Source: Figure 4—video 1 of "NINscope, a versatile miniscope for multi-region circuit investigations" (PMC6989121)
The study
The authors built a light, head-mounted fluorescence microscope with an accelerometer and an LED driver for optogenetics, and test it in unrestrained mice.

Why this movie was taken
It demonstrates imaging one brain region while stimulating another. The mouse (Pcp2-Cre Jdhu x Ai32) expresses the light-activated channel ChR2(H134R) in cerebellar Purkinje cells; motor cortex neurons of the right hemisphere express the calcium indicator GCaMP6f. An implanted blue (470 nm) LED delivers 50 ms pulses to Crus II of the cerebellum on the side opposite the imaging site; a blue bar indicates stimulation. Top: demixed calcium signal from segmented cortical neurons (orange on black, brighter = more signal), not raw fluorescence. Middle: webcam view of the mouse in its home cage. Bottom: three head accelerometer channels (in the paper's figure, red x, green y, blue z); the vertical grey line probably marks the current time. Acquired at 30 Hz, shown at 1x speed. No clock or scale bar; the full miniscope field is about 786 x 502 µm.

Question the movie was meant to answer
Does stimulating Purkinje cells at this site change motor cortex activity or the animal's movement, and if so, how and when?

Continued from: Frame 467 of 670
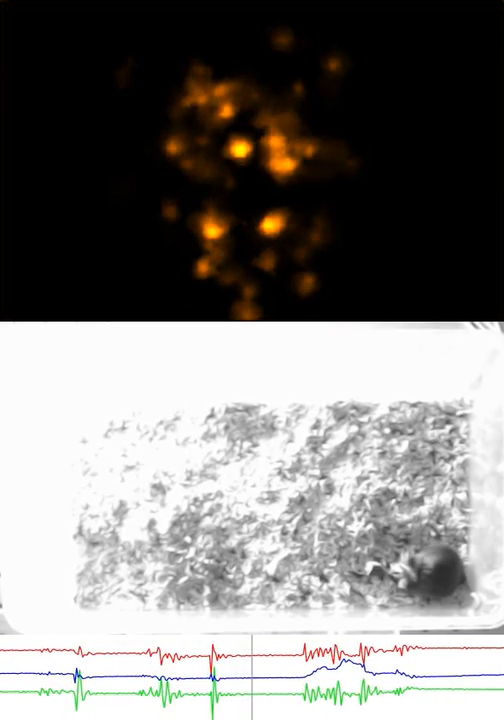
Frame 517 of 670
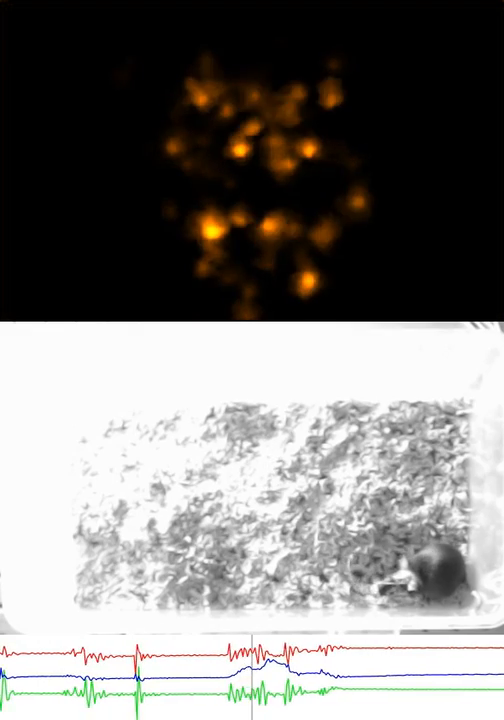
Motor cortex first turns over slowly while the head is still, then recruits a broad group after the mouse begins moving its head. Over the first second, one cell beside the upper cluster becomes strongly active and the left neuron of the bright lower pair climbs. Its partner and the lower chain dim, probably because firing there is slowing and calcium is clearing.

The bout begins about 2.1 s after the fifth pulse, with no stimulation bar visible. Repeated acceleration, a slow shift in one channel and the moving headpiece show a self-generated head turn. Two flank cells strengthen by about 0.3 s into it. By 0.5 s, new cells have appeared at the top and far flank, beside the central neuron and between the lower pair. Recruitment after onset favours movement execution or feedback over preparation. The delay resembles that after the pulses, which suggests the evoked jerk contributes to those waves too.

The sixth pulse is due in about 0.2 s, within this bout, so any evoked jerk will be hard to separate.

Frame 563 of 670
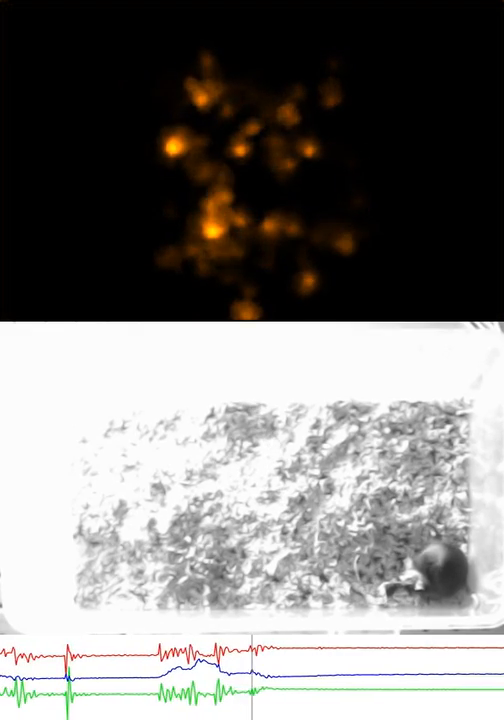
Motor cortex shifts activity to new neurons as the mouse completes its head turn, so self-generated movement is now the most economical explanation. A flank cell and a loose group beside the bright lower neuron begin to strengthen about 0.5 s into this stretch. By 0.8 s the flank cell is strong and another has appeared in the upper cluster, at or before a sharp jerk. Those rises therefore cannot be feedback from that jerk. A bottom-edge cell follows at about 1 s, then cells between the flank and lower neuron and one on the opposite side, while the far-flank and lower-side cells dim as their firing probably tapers.

The sixth pulse was due early on, but I see no stimulation bar and the ongoing bout masks any evoked movement. Activity near the usual 0.4–0.5 s delay therefore cannot count as a sixth response.

The slow acceleration shift largely reverses at the jerk, suggesting the tilt is released. The trace ahead soon flattens without another 3 s transient, so stimulation has probably ended or no longer evokes a jerk.

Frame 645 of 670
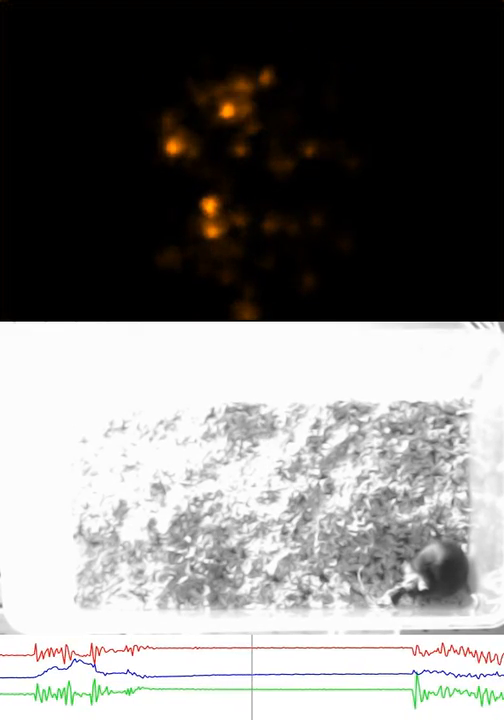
Motor cortex winds down as the mouse goes still, with only a few neurons gaining activity. As the last head ripples end, a neuron directly above the bright lower cell becomes strong by about 0.5 s, peaking near 0.9 s. A pair below the upper cluster and a cell above it join by then. This fits post-movement feedback or local spontaneous firing. Flank, chain and bottom-edge cells then fade over two seconds as firing slows and calcium clears. Late on, one of the pair brightens without head movement, so cortex is not simply decaying.

A seventh pulse would have been due about 1.6 s in, but I see no stimulation bar, the acceleration trace stays flat and no broad wave follows at 0.4–0.5 s. Stimulation has probably stopped, and this unstimulated comparison modestly supports a contribution of the pulse or its jerk to earlier waves. The next large transient is about 3.5 s ahead, off the 3 s rhythm and beyond the movie's end, so its cause cannot be checked.

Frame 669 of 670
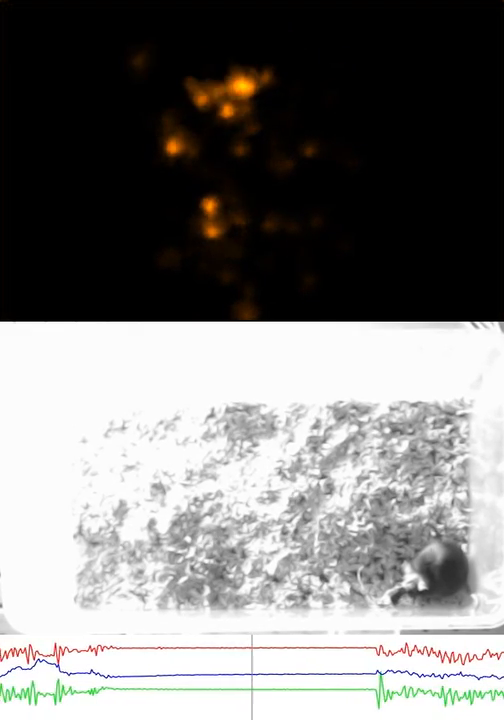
Motor cortex recruits a small neighbouring group of neurons while the mouse is still, so local activity can rise without a visible pulse or head movement. A cell in the upper cluster brightens first, within about 0.15 s, and climbs again until it is the strongest in the field by about 0.7 s. Near 0.5 s, cells beside it switch on fairly abruptly, and a faint isolated neuron appears farther out. The stepwise climb suggests repeated bursts, and the near-joint onset suggests shared input or recurrent excitation. The lower pair and the rest hold or dim slightly, so recruitment stays selective.

Acceleration is flat, and the next large transient is still about 2.7 s ahead, too distant to make preparation likely. This spontaneous-looking wave is confined to one cluster and amounts to only about two thirds of the weakest recruitment that followed a pulse. It shows that cortex can switch cells on by itself, but it does not match the broad waves seen after pulses and after self-made movement. The five tightly timed head jerks remain the strongest evidence for a stimulation effect, although startle to the light is not excluded.

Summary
Purkinje cells in Crus II inhibit the cerebellar nuclei, which drive the brainstem and, through the thalamus, the opposite motor cortex. At the start, cortex is sparsely active while the mouse sits in a corner. Five visible light pulses then arrive at about 2.7, 5.7, 8.6, 11.6 and 14.5 s. With each, head acceleration breaks out within about 0.07 s of the bar, and the head is visibly displaced by roughly 0.1–0.2 s, while the body stays in the corner. Cortex shows at most isolated steps at the pulses, and a wave of new neurons 0.2–0.6 s later. Between pulses, activity passes among changing groups. The largest of these waves follow self-generated head movements, at a similar delay. A sixth pulse would fall near 17.5 s, but no bar was seen and a head turn masks any response. The mouse then goes still from about 19 s to the end at 22.3 s. Broad cortical activity winds down, yet a small group switches on without head movement. The extracted GCaMP6f signals rise in steps and decay smoothly over seconds, so brief dips stay hidden.

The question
Stimulation very probably evokes movement: five pulses come with five jerks, about 3 s apart (bars at frames 81, 171, 259, 349 and 437). The third, fourth and fifth break from a nearly flat trace. In other mice, Purkinje photoactivation evokes twitches timed to the end of the light, and under anaesthesia muscle activity began before the cortex's first response peak, so the cortex is probably not the initiator (PMC3748751). With 50 ms pulses this movie cannot separate onset from offset, and without light-only controls startle cannot be excluded.

Motor cortex activity also changes, but late. New signal appearing 0.27–0.53 s after the pulses is about 2.6 times that expected for the same pulse train shifted in time, and all five pulses contribute. No such wave follows the time a seventh pulse was due, while the mouse is still. However, bouts starting near frames 400 and 500, without a visible pulse, are followed by equally broad waves at 0.3–0.7 s. The response is therefore best read as cortex following the evoked movement and its feedback; a direct cerebello-thalamic part is possible but not shown. Five trials cannot settle this.

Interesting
1. The jerk's timing holds while its form varies. On one axis it grows about 2.6-fold from the first pulse to the fifth; on the other axes it varies without trend. Posture, motor state or cumulative sensitisation could set the gain. I am fairly sure of the difference but unsure of its cause. Randomised pulses with posture tracking and neck EMG, plus ChR2-negative littermates, would test it.

2. Most recruited neurons change from pulse to pulse, but a source above the centre comes on 0.2–0.6 s after all five and also after self-generated bouts, so it probably follows movement. A different source, at the field's edge, steps up within 0.07 s of pulses one, two and four only. That is rarer than chance predicts, but stray light or image motion could mimic it. Light pulses in ChR2-negative mice, and silencing motor thalamus or restraining the head, would separate these readings.

3. Early head acceleration carries a fine ripple at about 5 Hz, whereas the closing seconds are almost flat until a large transient ahead. The ripple's rate would suit breathing or sniffing, so the mouse may pass from alertness to rest or freezing, while cortex stays active. The contrast is clear, but its meaning is a guess. Respiration, EEG and pupil recordings would distinguish these states.

